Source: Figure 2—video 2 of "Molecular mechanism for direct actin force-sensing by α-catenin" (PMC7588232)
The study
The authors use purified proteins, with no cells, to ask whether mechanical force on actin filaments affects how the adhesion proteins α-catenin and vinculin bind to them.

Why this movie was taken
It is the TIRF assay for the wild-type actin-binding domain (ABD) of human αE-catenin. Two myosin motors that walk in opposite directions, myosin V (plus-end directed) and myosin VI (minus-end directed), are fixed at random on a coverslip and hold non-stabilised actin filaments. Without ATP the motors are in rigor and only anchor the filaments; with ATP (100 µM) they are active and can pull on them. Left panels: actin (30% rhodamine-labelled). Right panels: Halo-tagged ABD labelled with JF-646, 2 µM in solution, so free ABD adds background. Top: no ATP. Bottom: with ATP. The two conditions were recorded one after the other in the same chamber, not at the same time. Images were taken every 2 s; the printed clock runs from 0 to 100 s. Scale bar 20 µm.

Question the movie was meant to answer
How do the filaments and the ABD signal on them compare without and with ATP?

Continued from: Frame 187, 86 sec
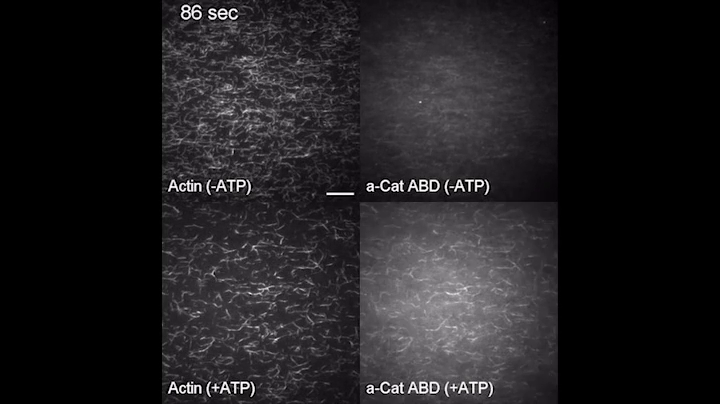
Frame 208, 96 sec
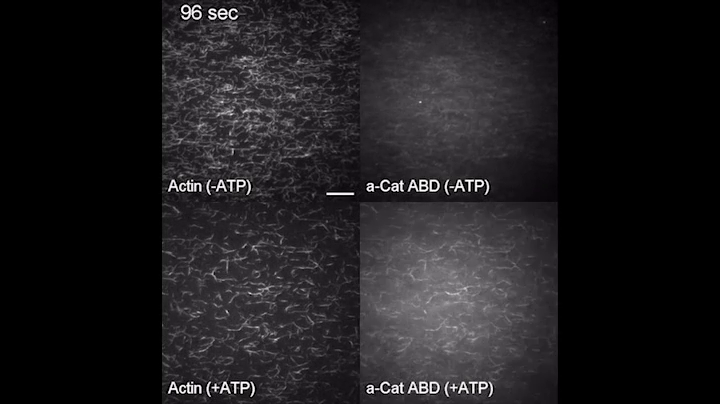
With ATP, loosely held actin keeps returning to the motor-coated surface while the anchored network stays in place. The angled filament above and to the left of the central cluster is close to its earlier form by 90 s in actin and ABD, so a break at 86 s now looks unlikely. By 92 s an upright segment appears just beside it, where one stood from 40 to 58 s, and persists to 96 s. This return favours a tethered filament swinging back over a new arrival. ABD marks it as soon as it is visible, so ABD either came with it or bound within about 2 s; neither requires a new pull.

The rod left from the former hook shortens to a compact bright piece by 92 s and stays ABD-marked. Just left of the cluster, a curved segment becomes continuous by 88 s in both channels. The small ring closes again by 92 s, with a faint ABD outline.

Actin has also been dimming, and the ABD on filaments falls with it, so ABD per filament is about the same at 96 s as at 86 s. That argues against ABD release and for a shared cause such as focus or excitation depth. Without ATP, the rigor-held mat and its faint ABD streaks remain unchanged.

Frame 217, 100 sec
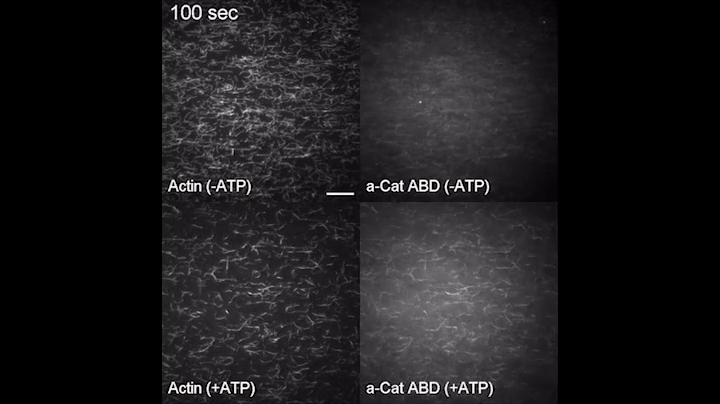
With ATP, the motors end the recording with the same anchored network they have held throughout, and the ABD still marks it. The central cluster and long curved filament keep their shapes to 100 s, the upright segment that returned by 92 s remains, and the short rod left from the former hook is still marked. A curved segment just left of the cluster becomes broken in ABD by 100 s and thinner in actin. Across the field actin, filament ABD and haze all dim, with the ABD-to-actin ratio unchanged, so a shift in focus or excitation is likelier than general release.

Without ATP, the rigor-held mat and its faint ABD streaks are unchanged. Over 100 s, ABD per unit of actin stays about two and a half times higher when motors can cycle, or about one and a half times after allowing for the brighter haze, as force-enhanced binding predicts.

The movie does not measure force, but its companions help. With only myosin V or only myosin VI, ATP does not raise ABD binding, so motor cycling alone is not enough. A truncated ABD without its C-terminal tail marks filaments about equally in rigor and with ATP, so rigor heads are unlikely simply to block the sites.

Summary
The αE-catenin ABD binds actin filaments held by surface-fixed myosin V and VI. With ATP, these motors walk toward opposite filament ends, so a filament gripped by both can be loaded; without it, they only tether. In rigor, a dense mat stays essentially fixed from 0 to 100 s, apart from one loose spot where a short fragment is visible at 30–34 s, intermittently at 44–48 s and then from 64 s to the end. The ABD forms only faint streaks in haze there.

With ATP, fewer filaments remain, and the ABD outlines many of them from 0 s to the end. Most stay held, including the long curved filament. Looser segments move: the central cluster flattens at 28–30 s, loosens by 34 s and flattens again by 52 s; a small ring repeatedly opens and closes; a hook loses and regains its arm at 12–18 s, then loses its base at 64–66 s and becomes a rod. ABD generally follows actin through these changes. Brightness swings dominated by haze or shared with filaments, as at 26, 38–44 and 84 s, and the joint dimming of actin and ABD after about 84 s, probably reflect illumination, focus or excitation depth.

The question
The ABD marks filaments more strongly with ATP than without it, even though less actin is present. The 0, 30, 68 and 100 s frames show this best; at 42 s haze rises. Per unit of actin signal, ABD is about two and a half times higher with ATP, but the haze is about 1.8 times higher too, so the real gain could be nearer one and a half fold.

This movie alone answers the comparison but not the cause: the difference is already there at 0 s, the fields differ in background and density, and force is not measured. The companion movies support force. With either motor alone, ATP does not raise ABD per actin (it falls with myosin V and barely changes with myosin VI). The ABD lacking its C-terminal tail binds about equally in both conditions, so rigor heads are unlikely just to block sites. Most filaments stay put in the single-motor movies as well, so stillness is not the evidence for load. Later work with this motor pair found that myosin force makes regions of nanoscale oscillating curvature in actin, which its simulations attribute to compression rather than tension, and that α-catenin prefers the extended sites typical of them (PMC13233326). 'Force' is therefore a safer word than 'tension'.

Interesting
1. ABD brightness varies among filaments; the flattened cluster and long filament stand out. Unequal load could explain this, but so could overlap, uneven illumination or height. Confidence is low to moderate. Flat-field-corrected ABD/actin ratios on single filaments under calibrated force would test it.

2. A strongly bent ring, about 5 µm across, carries ABD at 38–70 s and again after 92 s, and its ABD can still be seen at 60 s when its actin looks open. Because end-to-end pulling should straighten it, this could be baseline or curvature-related binding, or locally compressed segments. I am fairly sure of the signal, unsure of the cause. Filaments bent on micropatterns without motors could separate these.

3. Without ATP, actin lying across the mat's shared axis carries about half the ABD per actin of actin lying along it, while with ATP the difference is small. Flow might have left aligned filaments stretched before rigor heads locked them, but the truncated ABD, which has lost force activation, shows a similar drop in rigor, so filament overlap or polarised excitation may explain it instead. Few filaments lie crosswise, so confidence is low. Varying loading flow and filament density, then measuring ABD per actin by orientation, would test this.

